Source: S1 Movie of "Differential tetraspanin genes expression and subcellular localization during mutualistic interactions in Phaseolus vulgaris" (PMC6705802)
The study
The authors identify the tetraspanin genes of common bean (Phaseolus vulgaris), measure their expression in roots, root hairs, nodules and mycorrhizal roots, and use GFP fusions to examine where some of the proteins are in the cell. Tetraspanins are proteins with four transmembrane domains.

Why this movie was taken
It is part of the localization work in living roots. Composite bean plants with transgenic roots made with Agrobacterium rhizogenes express PvTET6 fused to GFP from the constitutive 35S promoter. The text cites the movie for growing root hairs; no inoculation with rhizobia or fungi is mentioned. There is one panel and one channel: green is PvTET6-GFP. Images are from a spinning disk confocal microscope; the methods describe a 40x water immersion lens. The caption gives 40 images 15 s apart, but the file has about 203 distinct frames, so the real frame interval is uncertain, and whether the focal plane was held fixed is not stated. No clock or scale bar is visible in the frames seen.

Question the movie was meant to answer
Where is PvTET6-GFP in these living root cells, and does its distribution change over time?

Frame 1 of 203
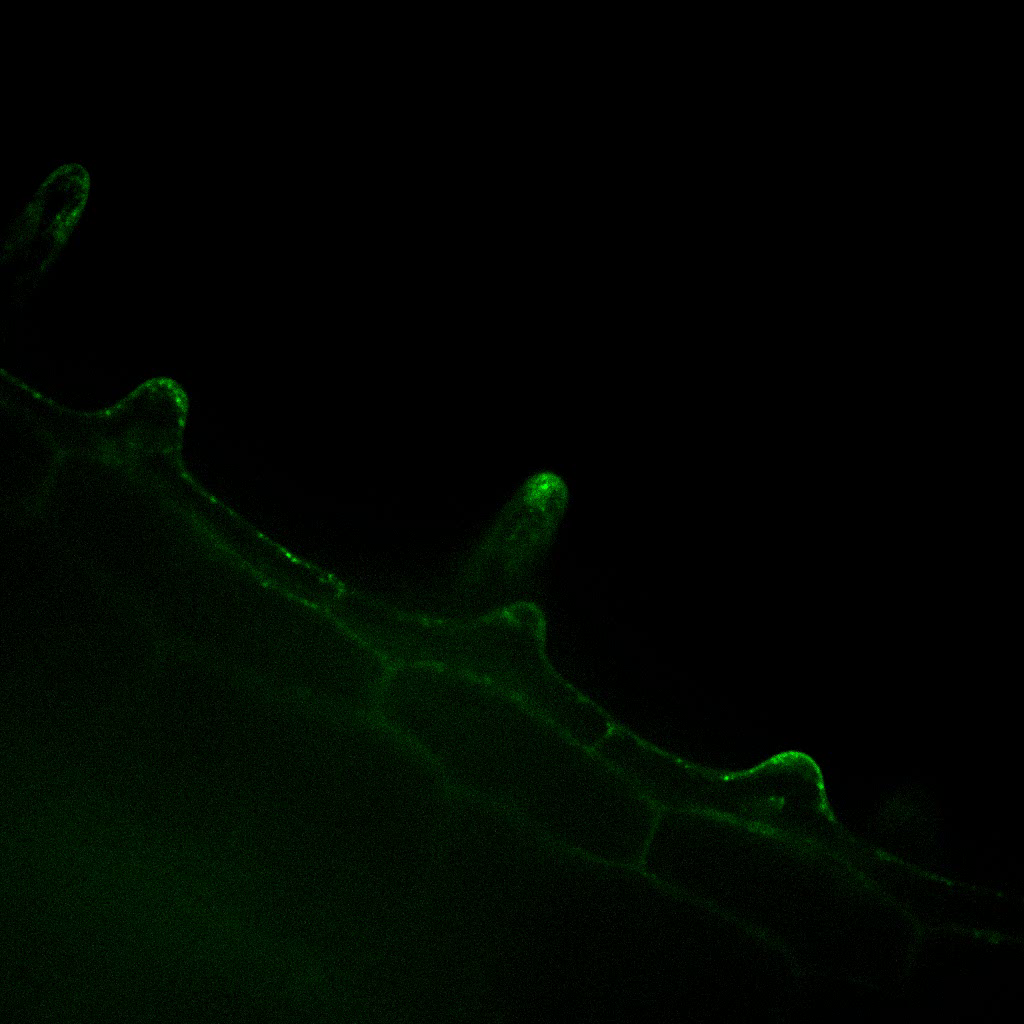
The outer layer of this living bean root is making root hairs. An epidermal hair cell first bulges through its outer wall, then extends by tip growth: secretory vesicles deliver membrane and wall material to the apex, while endocytosis recovers excess membrane. Tetraspanins in other organisms organize membrane microdomains and occur on both plasma membrane and endosomes, so the movie asks where PvTET6 sits and whether it moves. The 35S promoter drives the fusion constitutively, so local differences probably reflect protein placement or the amount of membrane more than local promoter activity.

Several stages are present together. Three epidermal cells carry short, rounded bulges, and two longer hairs project beyond them. PvTET6-GFP outlines the epidermal cells and, more faintly, the cortical cells beneath, leaving large dark interiors that are probably vacuoles. This fits the plasma membrane, although vacuoles press cytoplasm into an equally thin rim. The protein is strongest along the domes of two bulges, weaker in the middle one, and concentrated in the apex of one hair, where secretory membrane would be expected to gather. Bright puncta along the cell edges could be vesicles, endosomes or membrane clusters; their movement should help separate these. One frame cannot show growth.

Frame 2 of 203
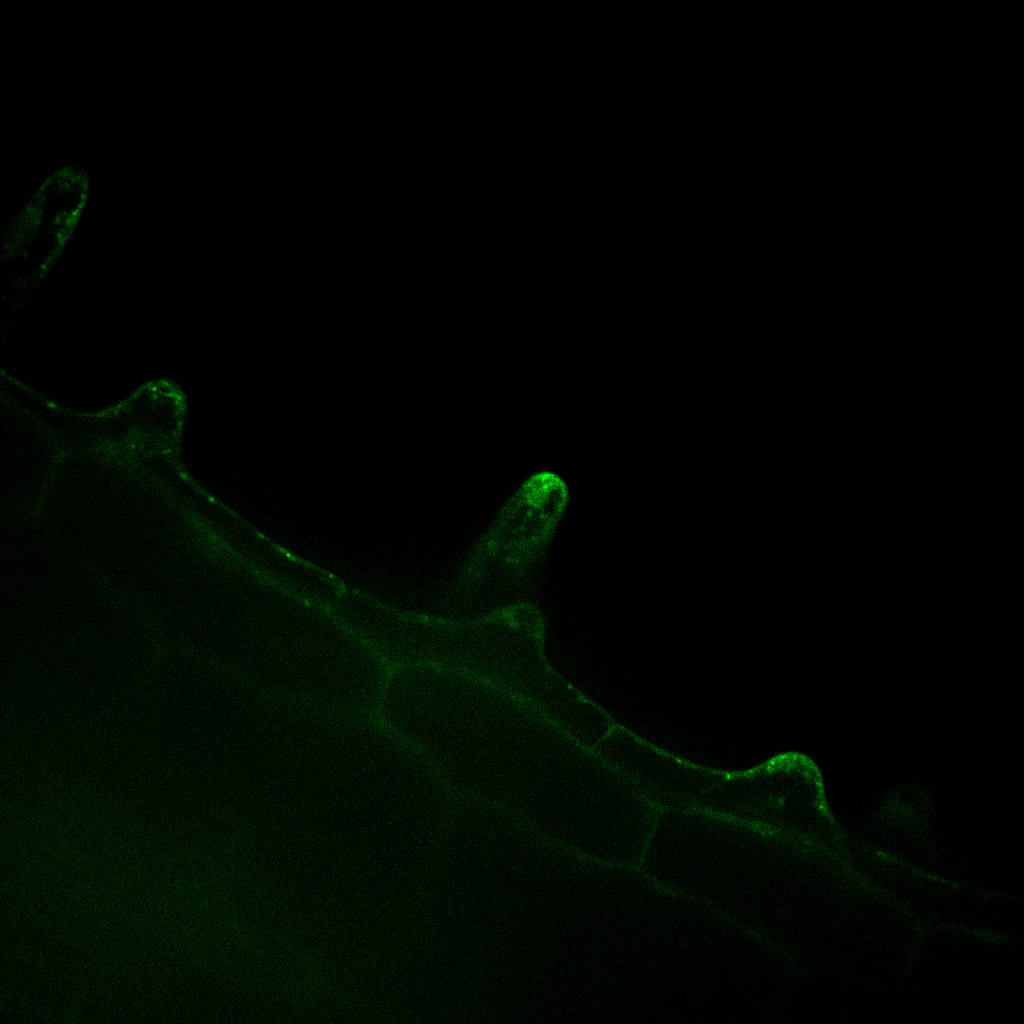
The root is probably being cut at a slightly different depth, because fine detail changes in one step in widely separated cells while the tissue layout holds. Cell outlines and end walls keep their positions, and neither the bulges nor the hairs measurably lengthen. Changes in PvTET6-GFP here are therefore weak evidence of movement.

The new plane does show how the protein is arranged. Around the third bulge, the smooth line at the dome gains a finely speckled layer just beneath it, and in the first bulge spots now lie inside the dome as well as along its edge. A plasma-membrane pool with a second pool in vesicles or endosomes beneath it would look like this. Along the outer face of the epidermal cell between the first two bulges, some puncta near the end wall are lost while a cluster on the line remains.

In the middle hair, PvTET6 still fills the apex, but a dark pocket now sits just behind the dome, perhaps a vacuole lobe or another unlabelled organelle. More of its shank and a faint neighbouring bulge also come into view.

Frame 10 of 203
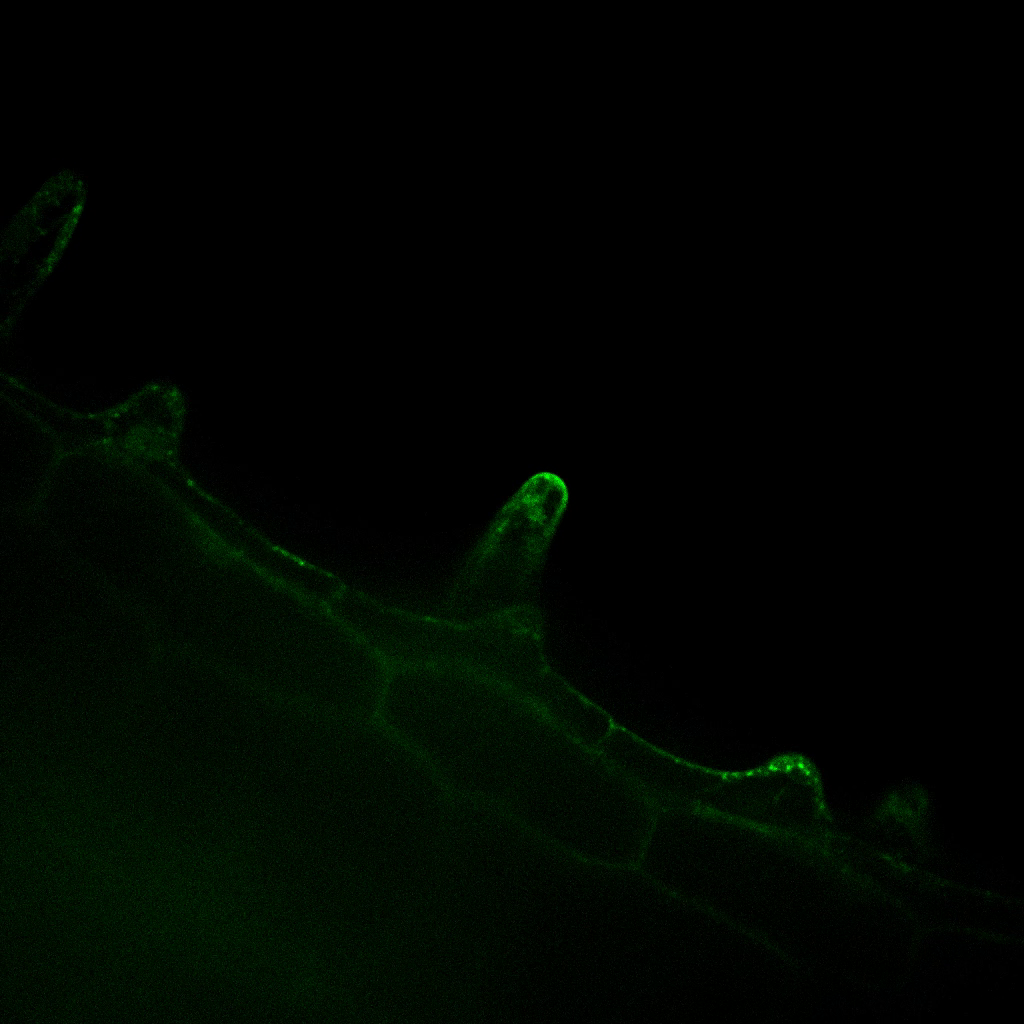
In the third bulge, PvTET6-GFP gathers into compartments or clusters just under the dome. The finely speckled layer coarsens over several frames into larger, discrete puncta beneath a dome line that stays continuous. Spots this distinct, lying inside the outline, favour endosomes, Golgi/trans-Golgi bodies or grouped vesicles over plasma-membrane patches alone, though no organelle marker is present to tell. The other cells look much the same during these frames, so the coarsening is probably real traffic or clustering.

The last frame is different: the first bulge's dome dims, the third bulge's dome line softens and the faint neighbouring bulge sharpens in one step, so the plane has moved. The middle hair now shows PvTET6 as a continuous line around the apex, with a patchy strand of cytoplasm behind it, which supports a plasma-membrane pool at the tip. A labelled body that sat inside the third bulge's dark interior is replaced in the same step by a faint oblique line, as if the new plane cuts a thin cytoplasmic strand leading to it. The dark pocket persists, probably as vacuole, and the middle hair's tip has not advanced.

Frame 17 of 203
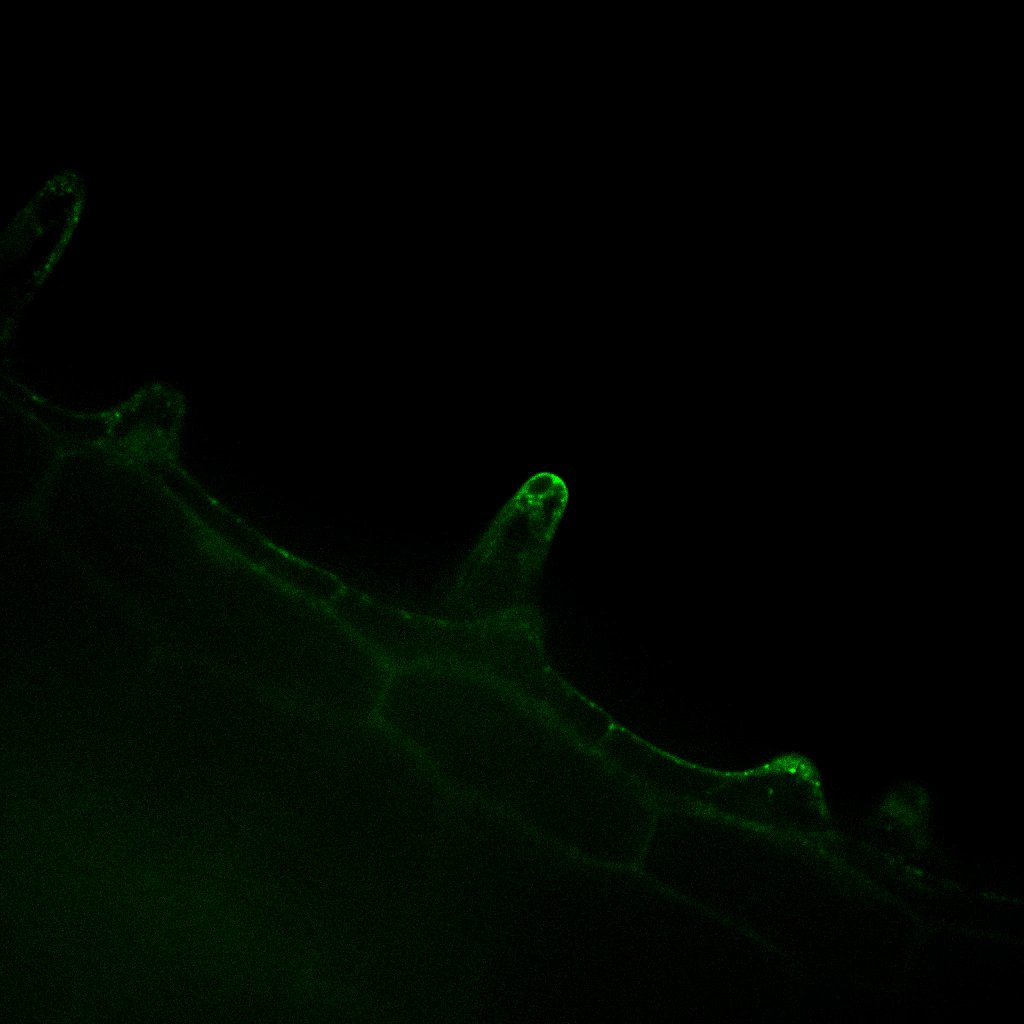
The cytoplasm at the hair tips keeps reorganizing without measurable growth. In the third bulge, the row of large PvTET6-GFP puncta holds at first, then gives way to a thicker, more finely speckled cap. The earlier coarsening was therefore temporary, as expected if endosomes or Golgi-derived compartments gather and disperse. The faint oblique line in this cell's dark lumen is followed late in the interval by a sharp punctum at nearly the same place. It is too far from the outline to be plasma membrane in this plane, and probably rides that thin cytoplasmic strand across the vacuole.

Beside the first bulge, a bead on the outer line of the epidermal cell moves steadily away from the bulge over the whole interval. This is the first compartment that can be followed from frame to frame, and it shows that at least some of these beads travel, probably on actin in the thin cortical cytoplasm.

In the middle hair, discrete puncta gather behind the apex, and by the end a rounded dark pocket lies directly under the dome, with labelled material behind it. The pocket I called lasting is thus changing shape or place, as vacuole lobes do. Growing root hairs usually keep vacuole out of a vesicle-rich apex, so this hair may have slowed or paused, though its contents have not been identified.

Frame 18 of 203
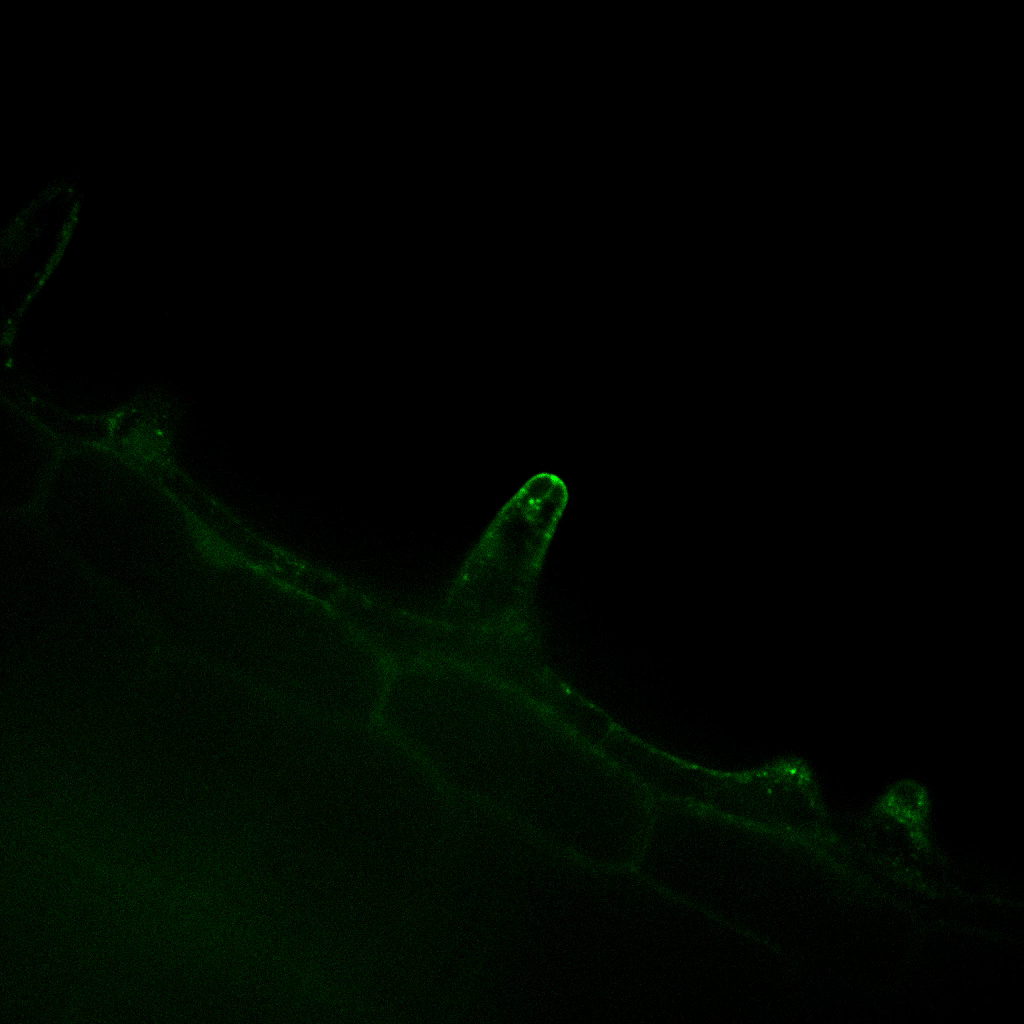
The root cells are mostly being seen at a different depth, because widely separated cells change together in one step while the tissue layout stays put. The first and third bulges lose their crisp domes as the neighbouring bulge becomes sharp, and the first hair's apex looks fainter and shorter, which should not be read as retraction. Brightness changes here therefore do not show PvTET6 moving.

The new plane does add anatomy. The neighbouring bulge has PvTET6-GFP around its dome and in speckled material below a darker apical area. Along the epidermal cell beyond the first bulge, the outer line gives way to scattered puncta, probably because the plane now grazes peripheral cytoplasm, where small compartments would lie. In the middle hair, a thin labelled partition separates dark pockets and bright puncta cluster behind the apical one, which fits vacuole lobes divided by cytoplasm. The third bulge's inner punctum stays in nearly the same place, so it is not moving fast. The middle hair's tip has not advanced.

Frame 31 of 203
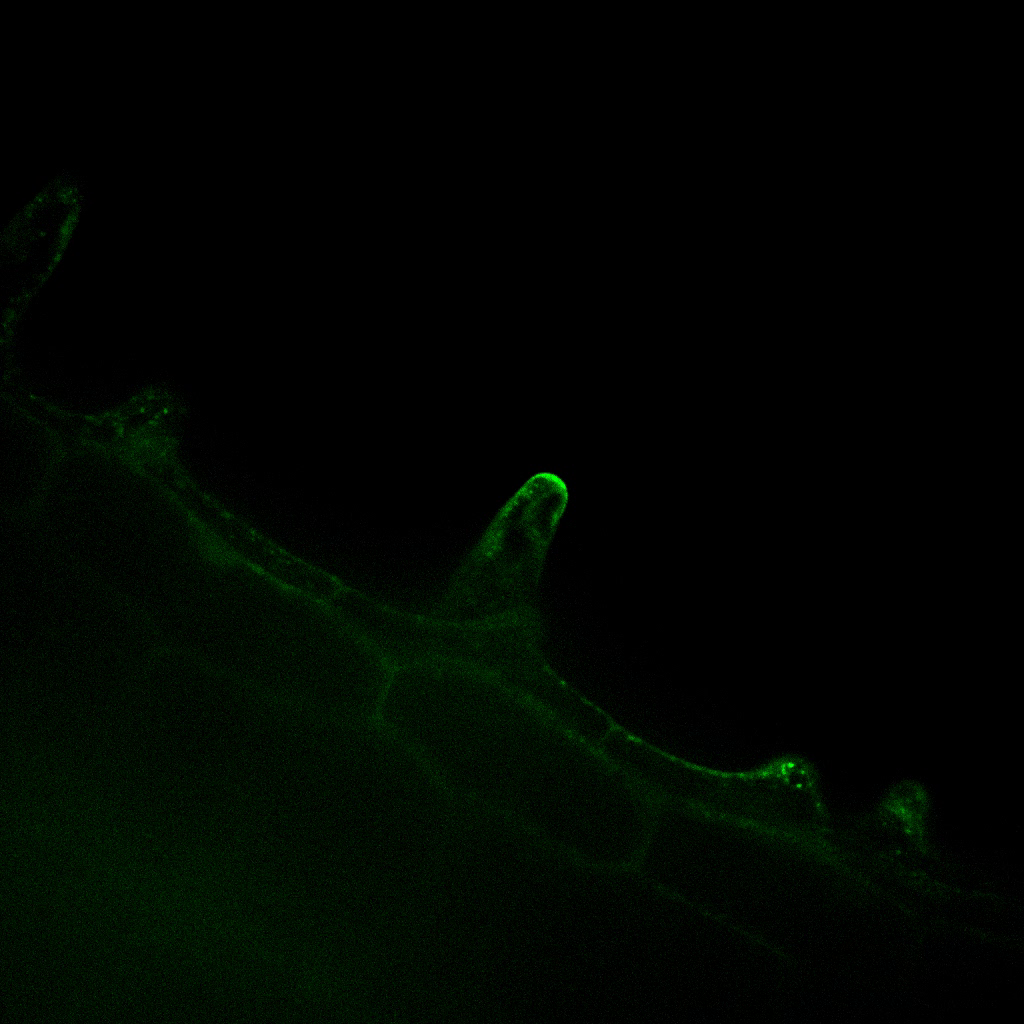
Internal compartments carrying PvTET6-GFP regroup in the third bulge, repeating the coarsening seen earlier. Fine speckles under its dome gradually become distinct puncta, which by the end brighten and crowd around a small dark space, perhaps a vacuole lobe. The punctum in this cell's lumen meanwhile moves over a few frames up to the near shoulder of the dome and joins the labelled cytoplasm there, so it was an internal compartment travelling through the cell, probably along a strand. Endosomes or Golgi/trans-Golgi bodies that gather, disperse and gather again would explain the rest. The first bulge regains some dome detail while the neighbouring bulge slowly dims, so the focal plane is probably drifting back, and part of the brightening may come from that.

In the middle hair, the partition between the dark pockets breaks up, a rounded pocket shows briefly under the dome, and labelled strands then run behind a thicker PvTET6 cap. Vacuole lobes and cytoplasmic strands are probably remodelling, with more labelled membrane at the apex, although focus could also thicken the cap. Such a cap could mean secretory vesicles returning, which weakens my suggestion of a pause, but the tip still has not measurably advanced.

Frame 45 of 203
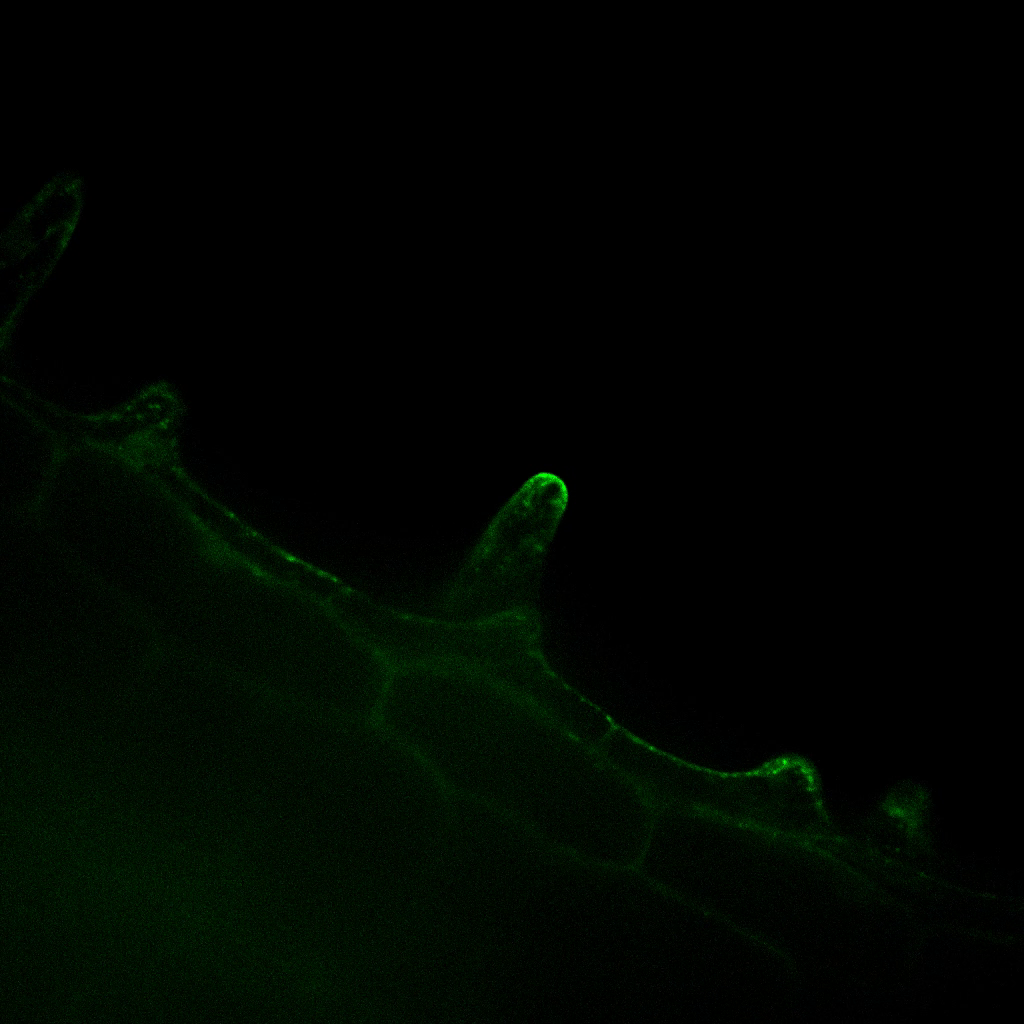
The third bulge's PvTET6-GFP compartments disperse again, completing a second round of gathering and spreading. The crowd around the small dark space breaks up first, puncta then line the dome and reach down its far flank, and by the end they form a finer, speckled layer just inside the surface. This fits endosomes or Golgi-derived bodies moving through peripheral cytoplasm while the bulge keeps its shape.

Along the epidermal cell beyond the first bulge, a bead travels steadily toward that bulge, covering nearly one hair width over the interval. Movement this continuous is transport rather than a new plane bringing other spots into view. The neighbouring bulge fades slowly as the first bulge's outline and the outer line sharpen, so gradual focal drift probably still contributes to the apparent cycling in the third bulge.

In the middle hair, the long dark space gives way to a small, rounded pocket pressed under the dome, with labelled material behind it. PvTET6 stays strongest at the apical rim, but the thick cap has not persisted, weakening my suggestion of returning secretory vesicles. A vacuole lobe this close to a tip that still has not advanced again favours slow or paused growth.

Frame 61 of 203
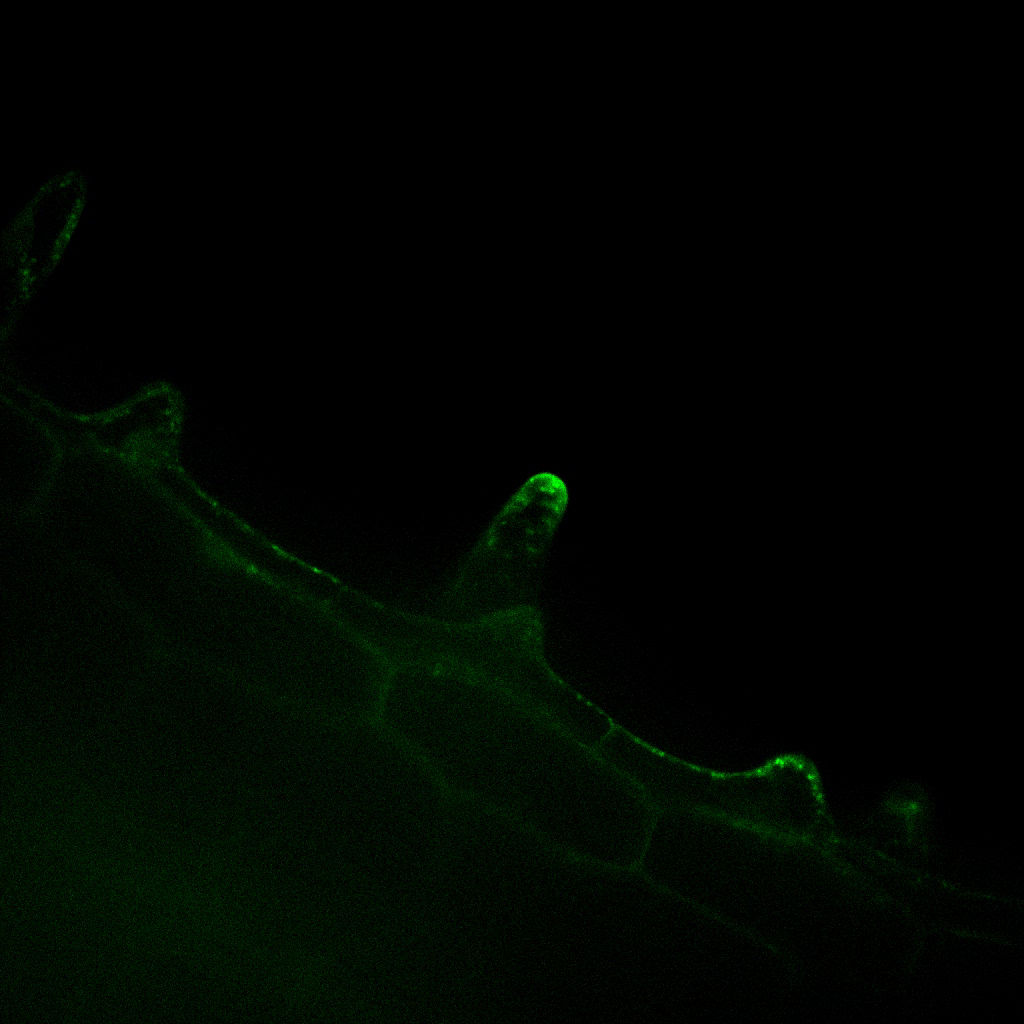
The middle hair refills its apex with labelled membrane. The dark pocket that was pressed under the dome shrinks over the first frames, then PvTET6-GFP builds gradually into a deep cap, and by the end small dark pockets lie only behind it, divided by a labelled band. Cytoplasm has probably pushed the vacuole lobes back, bringing vesicles or endosomes into the tip. Large puncta gather just behind the cap as the lower shank loses its own. The tip still has not advanced, so the vacuole's approach was temporary and is weaker evidence for a pause than I suggested.

In the third bulge, the speckled layer coarsens for a third time into a row of distinct puncta along the dome and far flank, around a clear dark interior. The bead that was travelling along the epidermal cell toward the first bulge keeps its direction but slows, covering about a third of a hair width, so transport here varies in speed. The first bulge and first hair also now show labelled rims around darker interiors while the neighbouring bulge fades, so a plane nearer these cells' midline probably explains some of the change, perhaps including part of the cap.

